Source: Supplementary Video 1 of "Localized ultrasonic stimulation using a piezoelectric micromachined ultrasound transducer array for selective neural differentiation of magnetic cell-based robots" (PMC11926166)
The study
The authors load human neuroblastoma SH-SY5Y cells with poly-L-lysine-coated superparamagnetic iron oxide nanoparticle clusters to make "Cellbots". They use an electromagnetic system to position the cells in a culture dish and a miniature ultrasound array to stimulate chosen areas, and examine neurite length.

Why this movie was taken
It documents the magnetic manipulation step. Cells were incubated with particles (100 µg/mL, 4 h), kept about 20 h in particle-free medium, trypsinized and suspended in culture medium in a dish inside an eight-coil electromagnetic system. A single Cellbot is about 10 µm across. Imaging appears to be bright-field, with no fluorescent marker. The paper gives 20 mT at 10 Hz for manipulation to a target region; whether every part of this movie uses those settings is not certain. The file opens with a title card; a later frame is labelled "5x normal speed". Scale bar 100 µm. No clock is printed.

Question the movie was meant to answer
How do particle-loaded cells, single or grouped, behave under a rotating magnetic field?

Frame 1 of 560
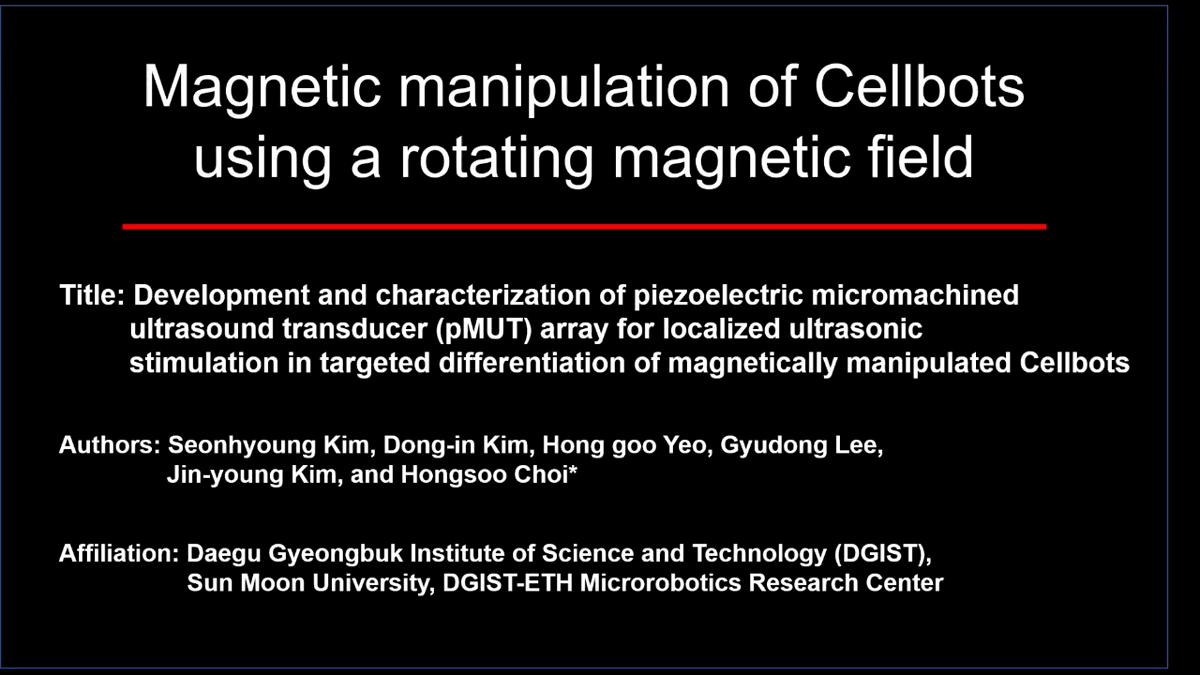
The system is a suspension of human SH-SY5Y neuroblastoma cells turned into magnetic bodies by their own uptake of iron oxide. In other cell types, positively charged poly-L-lysine coatings stick to the negatively charged cell surface and are taken in by endocytosis, so most of the particles here probably sit in endosomes and lysosomes, although some could remain on the membrane. Trypsin has cut the adhesion proteins that anchored the cells, so they should be rounded, about 10 µm across, and free to move until they rebuild attachments. These cells can grow neurites, which is why the authors want to place them before ultrasound stimulation.

A rotating field should twist the magnetic clusters, and the cytoplasm and membranes around them would pass that torque to the whole cell. A spinning cell near the dish floor can roll, because drag is uneven between its floor side and its fluid side. Neighbouring loaded cells may also attract one another as magnetic dipoles and turn as a group. The experiment asks how single and grouped cells respond, with motion driven from outside rather than by crawling.

Their present state is unknown: this frame is only the title card, which names the rotating field but shows no cells.

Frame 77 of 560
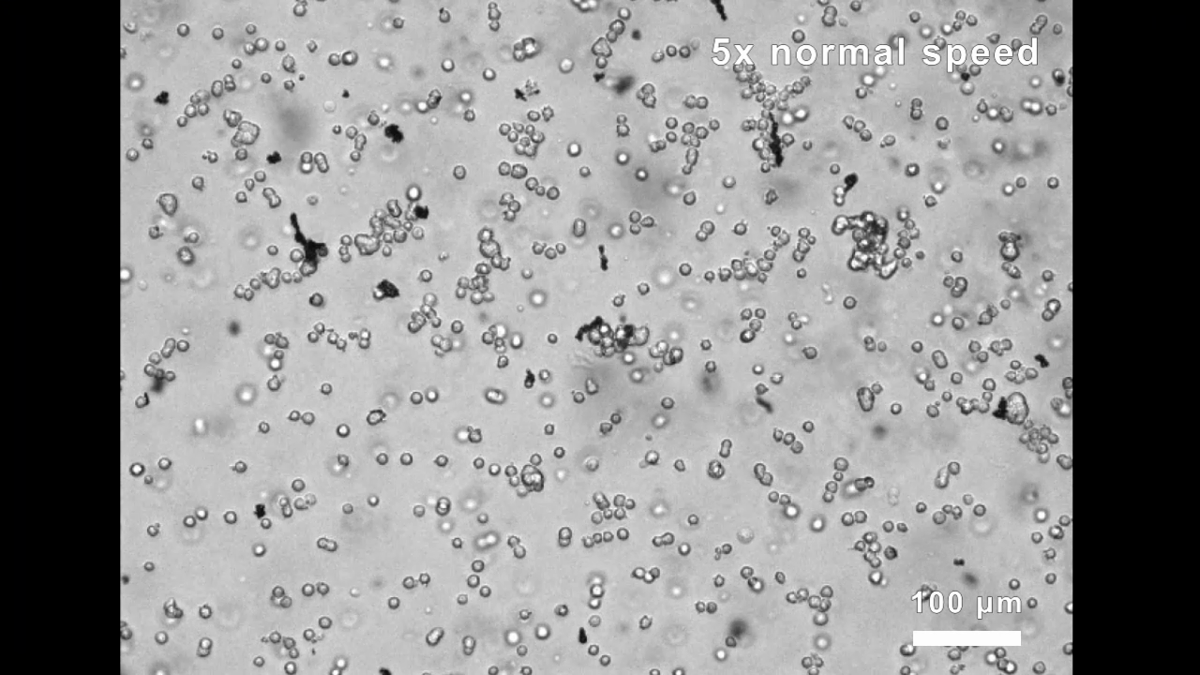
The SH-SY5Y cells are in the detached state expected after trypsin: nearly all are rounded, about 10 µm across, and show no neurites or spreading, so little should anchor them against magnetic torque. Many lie in one focal plane, probably settled near the dish floor, while blurred cells at other depths suggest that some are still suspended.

The population is already mixed, with single cells, pairs, short rows and larger clumps. Magnetic attraction between loaded cells could build such rows, but they share no clear direction, and incomplete dissociation or renewed cell-cell adhesion would also join cells.

Opaque, irregular or rod-like bodies lie among the cells and against several clumps. They are probably aggregated iron oxide, which refines the earlier picture: some magnetic material seems to be outside the cells, and could drag attached clumps more strongly than internalized particles move single cells. This first view of the cells cannot yet show rolling or field response.

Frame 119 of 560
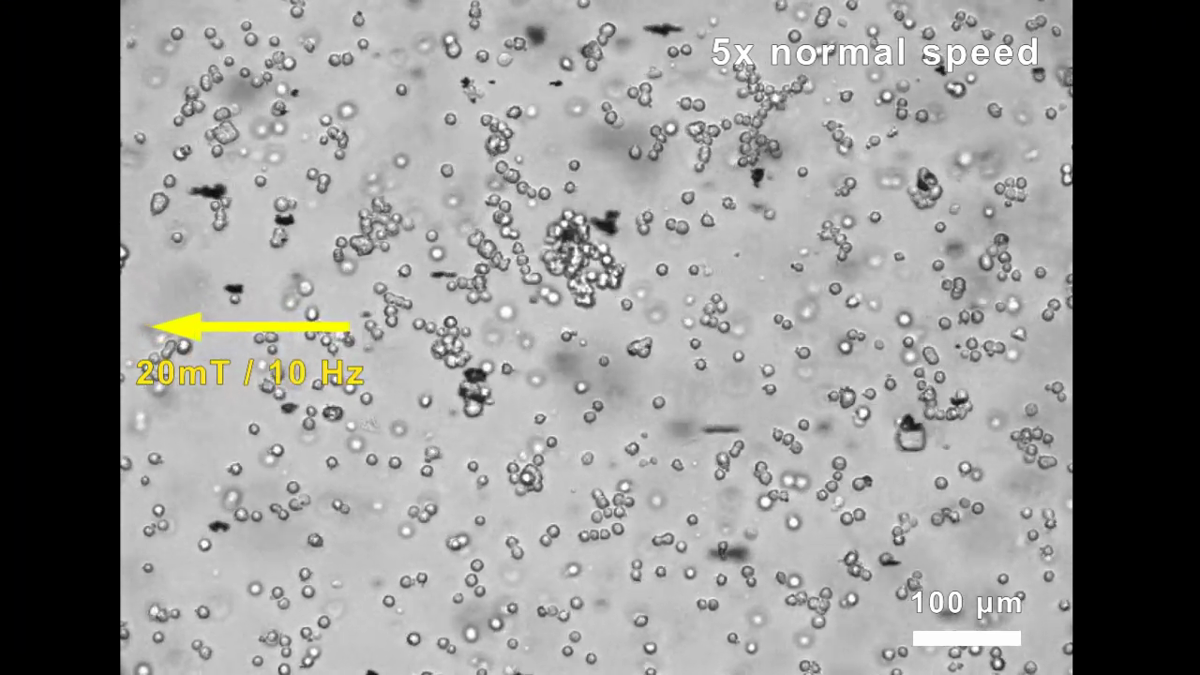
The rotating field is now moving the most magnetic bodies fast, while most single SH-SY5Y cells lag far behind. Everything holds still until shortly after the 20 mT, 10 Hz label appears. Then the largest clump tumbles about 270 µm in the arrow's direction, and a smaller iron-bearing clump turns and travels roughly half as far. Of the cells that can be followed, most shift by less than about 5 µm, but roughly a fifth advance 10–35 µm in the same direction and almost none go backward. Some of these lie hundreds of micrometres from the big clump, so weak rolling driven by their own iron is plausible, although flow stirred by other bodies could contribute.

Elongated iron aggregates swing into line with the travel axis and then lengthen and shorten repeatedly, as if turning end over end. That fits a field rotating in a vertical plane, so floor friction probably converts spin into rolling. One aggregate leaves its neighbouring cells behind and reaches the big clump, so that contact was weak. The clump also sweeps up a row of cells in its path, growing by collision and adhesion. This supports the earlier idea that external iron drives clumps, though size and internal load could contribute.

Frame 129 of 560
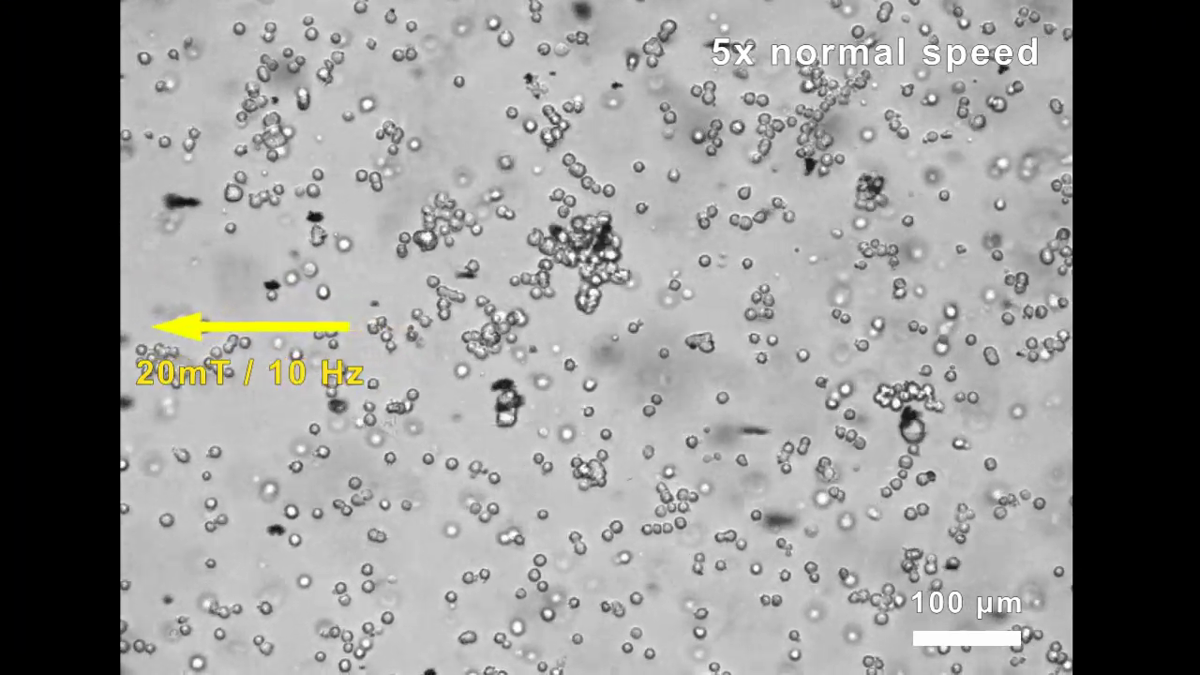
The big clump keeps rolling in the arrow's direction and now incorporates the iron aggregate that had just reached its trailing edge. That iron appears at the clump's top, then its leading side, then its trailing side again, so clump and iron are probably tumbling together about a horizontal axis. The outline keeps changing and a tail of cells stays attached, suggesting flexible cell-cell contacts that still hold under the torque. The rotation rate cannot be read at this sampling.

Most single cells and short rows shift together the opposite way, probably because the stage is following the clump or the medium is drifting. Relative to them, the clump gains about 55 µm and meets cell rows ahead of it. A smaller dark, compact clump gains roughly twice that, so size alone does not set speed; iron load and floor drag probably matter. Another iron-bearing clump gathers a neighbouring cell group, again growing by collision. Some iron bodies barely advance, perhaps because they contact the floor poorly or are stuck to it.

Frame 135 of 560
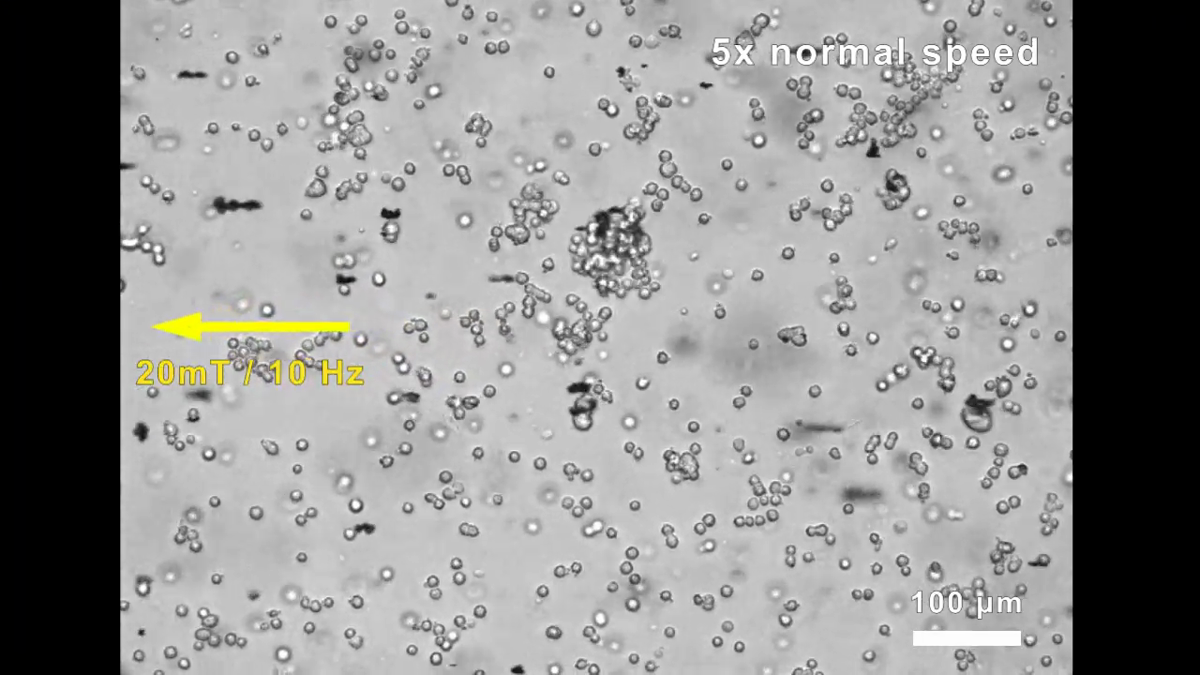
The big clump keeps rolling and folds up into a denser, rounder aggregate. Its trailing-side tail narrows and stretches, then is drawn in until the outline is compact. Two iron masses keep changing places around the clump's upper part, so the tumbling body probably wraps its loosely held cells onto itself, with cell-cell adhesion keeping them in place. Cells that lay just ahead of it are now beneath it or incorporated, while a nearby group that the extended tail approached stays behind.

Single cells and short rows again shift together opposite the arrow, by about 85 µm, still best explained by stage following or drift. Relative to them, the clump advances about 60 µm, and the small compact iron-bearing clump about as far; others manage roughly 15–25 µm. One of these slower clumps has largely lost the cell row I described it as gathering: the row has broken up and part has moved ahead, so that capture was only transient. Attachment strength therefore probably limits which cells get carried.

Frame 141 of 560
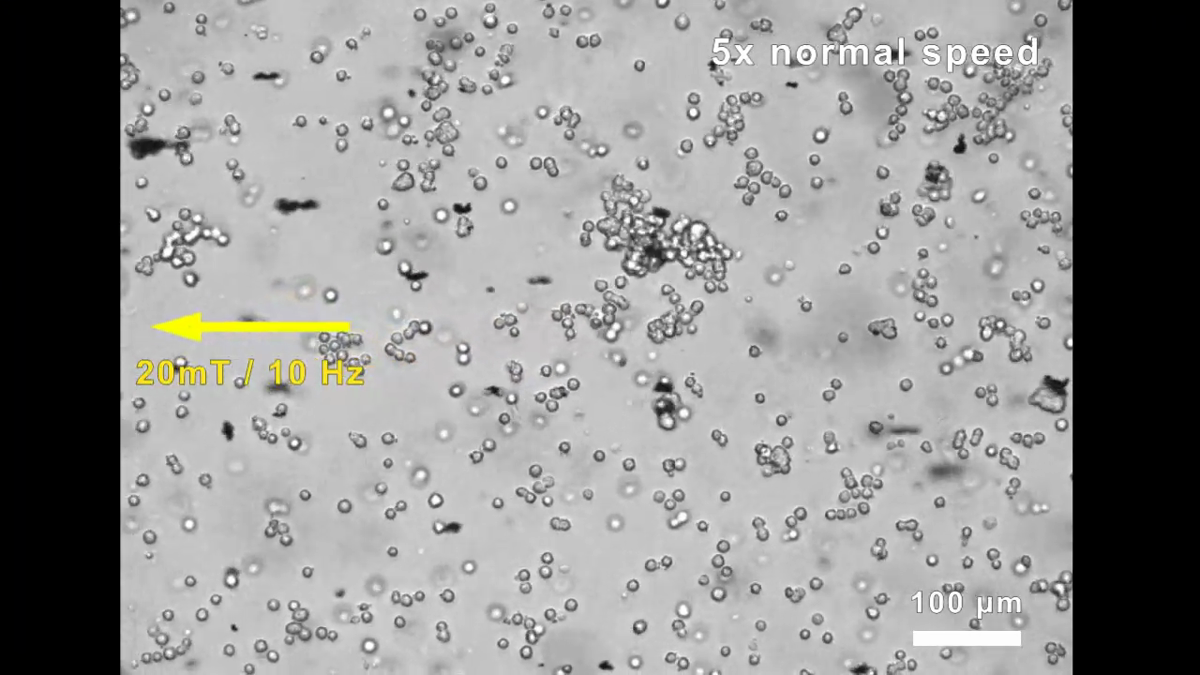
The big clump opens out again, so the compaction I described was a passing phase of tumbling rather than a stable change. Its rounded body swings round until its cell-rich lower part becomes a broad trailing lobe, with the iron masses nearer the front. One iron mass passes from the clump's upper edge to its leading side and then its lower edge, while another remains at the upper edge. Torque therefore probably acts mainly on the iron, while passive cells drag behind through flexible contacts that stretch and hinge without visibly breaking.

Single cells and short rows again shift together opposite the arrow, by about 80 µm. Relative to them, the clump's front gains roughly 45 µm but its rear almost nothing. That front runs into a loose cell group ahead and now touches it; whether they adhere is unclear, and the obstacle may be slowing the clump. The small compact iron-bearing clump gains about 40 µm, while other iron-bearing clumps barely advance.

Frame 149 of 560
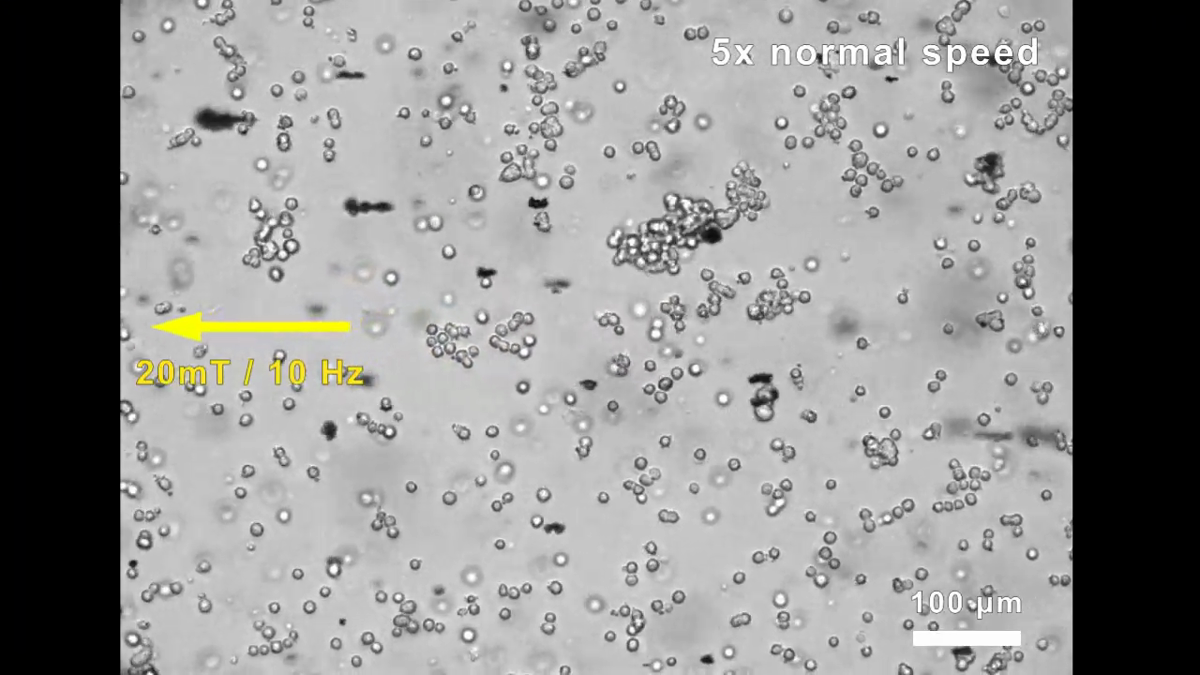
The big clump rolls past the loose cell group it had run into, rather than collecting it. That group keeps its place relative to its unclumped neighbours and ends up behind the clump, still joined by a thin bridge of cells. Contact alone is therefore not enough for capture: the new adhesions are probably too few to pull the group along, and the bridge may be stretching under load. Meanwhile the clump folds its trailing lobe in, rounds up, then elongates again, while its iron appears on the trailing side, the leading edge and the trailing side again, consistent with continued tumbling.

Single cells and short rows shift together opposite the arrow by about 100 µm. Relative to them, the clump's front gains about 75 µm, so the obstacle slowed it only briefly, if at all. The small compact iron-bearing clump gains about 50 µm and appears to pick up a nearby iron aggregate, whereas another iron-bearing clump gains only about 10 µm. Visible iron alone evidently does not guarantee fast rolling; its attachment or floor contact probably matters too.

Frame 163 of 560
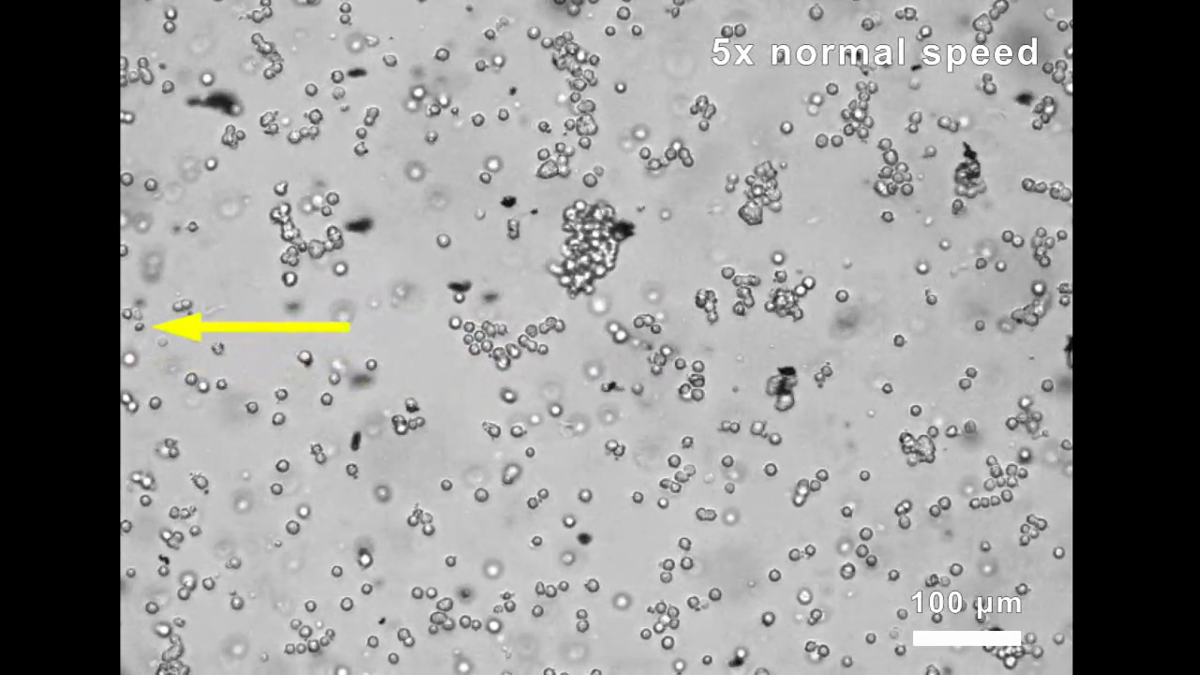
The big clump keeps rolling in the arrow's direction and breaks free of the cell group it had been towing by a thin bridge. Early in the interval that group shifts roughly 10 µm toward the clump relative to its neighbours; then a clear gap opens, and the group stays behind. The bridge's few cell-cell contacts therefore transmitted force briefly before failing, while the many contacts inside the clump held.

The clump's iron passes from the trailing side across its body to the leading edge, then back to the trailing side. The clump rounds up, elongates along its path, then ends elongated across it. Some shape changes I attributed to folding may be a tumbling, uneven body seen from different sides.

Relative to unclumped cells, the clump's front advances about 85 µm. A small iron body accompanying a cell pair gains about 55 µm, and the pair keeps pace, probably attached. A larger iron-bearing clump gains only about 15 µm, again showing that visible iron does not predict speed.

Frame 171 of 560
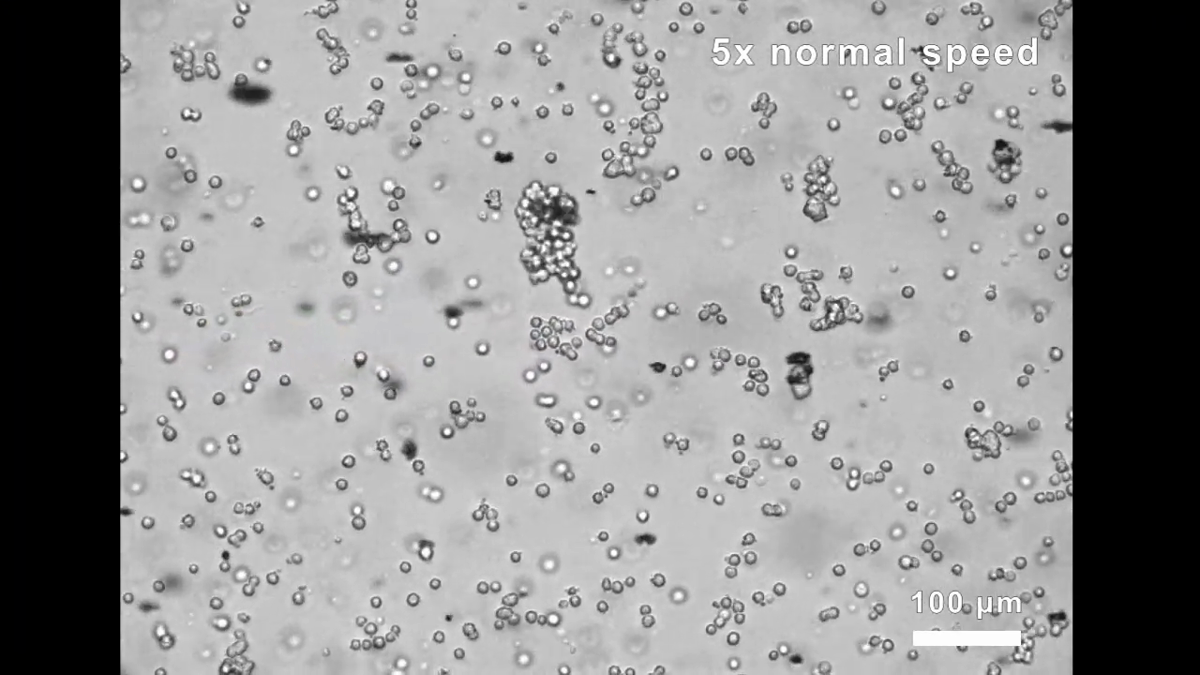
The big clump keeps rolling in the same direction after the arrow disappears, so the disappearance does not mark the end of actuation. It gains about 90 µm on unclumped cells, while its iron crosses from trailing side to leading edge and back toward the middle. Its cell-rich end narrows, broadens and tapers again, as expected for a deformable, uneven body turning over. It passes beside the loose cell group ahead without visibly carrying it off.

The cell pair ahead of the clump also keeps advancing, by about 75 µm, but its gap from the small iron body widens from roughly 25 to 40 µm. My suggestion that they were attached now looks wrong. Internalized particles may propel the pair, although flow pushed ahead of the clump could also carry it.

Elsewhere, an iron aggregate gains about 50 µm and overlaps a loose cell group, which holds its place. Whether they touch is unclear, because the iron is blurred and may lie at another depth.

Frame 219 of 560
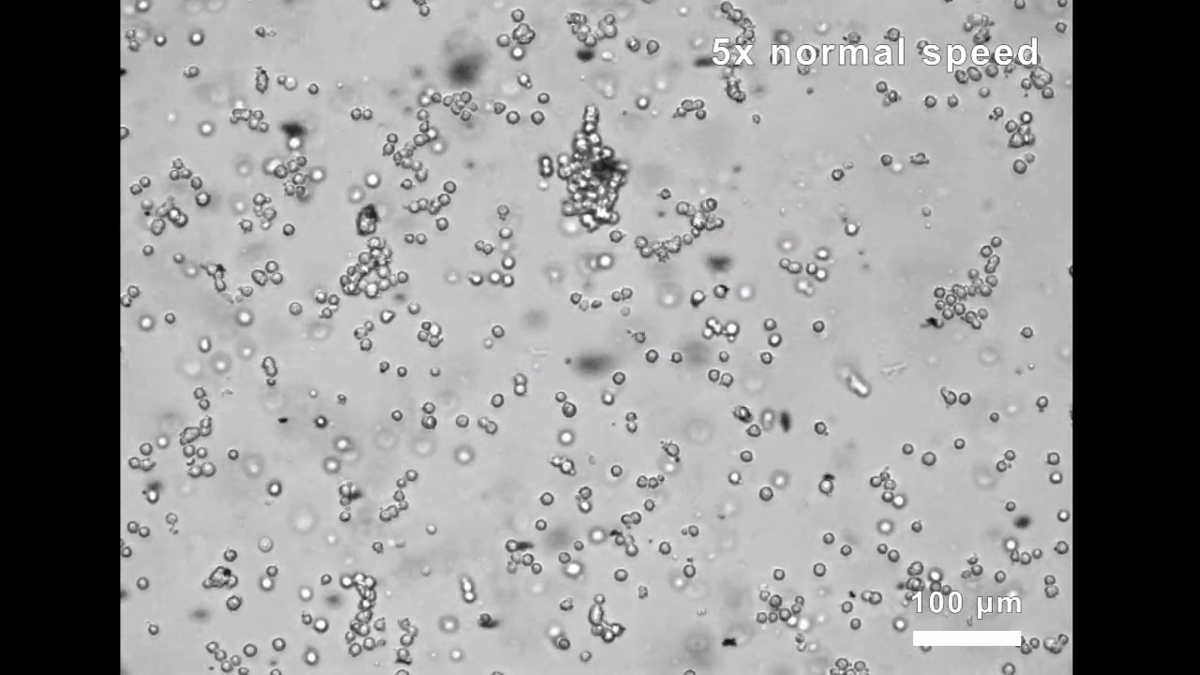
The big clump keeps rolling the same way, gaining roughly 250–330 µm on the less mobile cells, with hints of slowing at the end. Its iron switches repeatedly between leading and trailing sides, as expected if magnetic torque still tumbles the whole body. Short cell rows project and fold back, so cell-cell junctions act as flexible hinges while the core holds together.

The clump overtakes the loose cell row that an iron aggregate overlapped earlier. That iron separates from the row early on, so any attachment was weak, or the two lay at different depths. As the clump passes, the row swings from across the travel path to partly along it and shifts forward relative to more distant cells, then falls behind. Flow around the rolling clump or brief contact probably dragged it without forming lasting adhesions.

Most unclumped cells still show no comparable propulsion. Their own iron load may be too small, or floor contact too strong, for fast rolling.

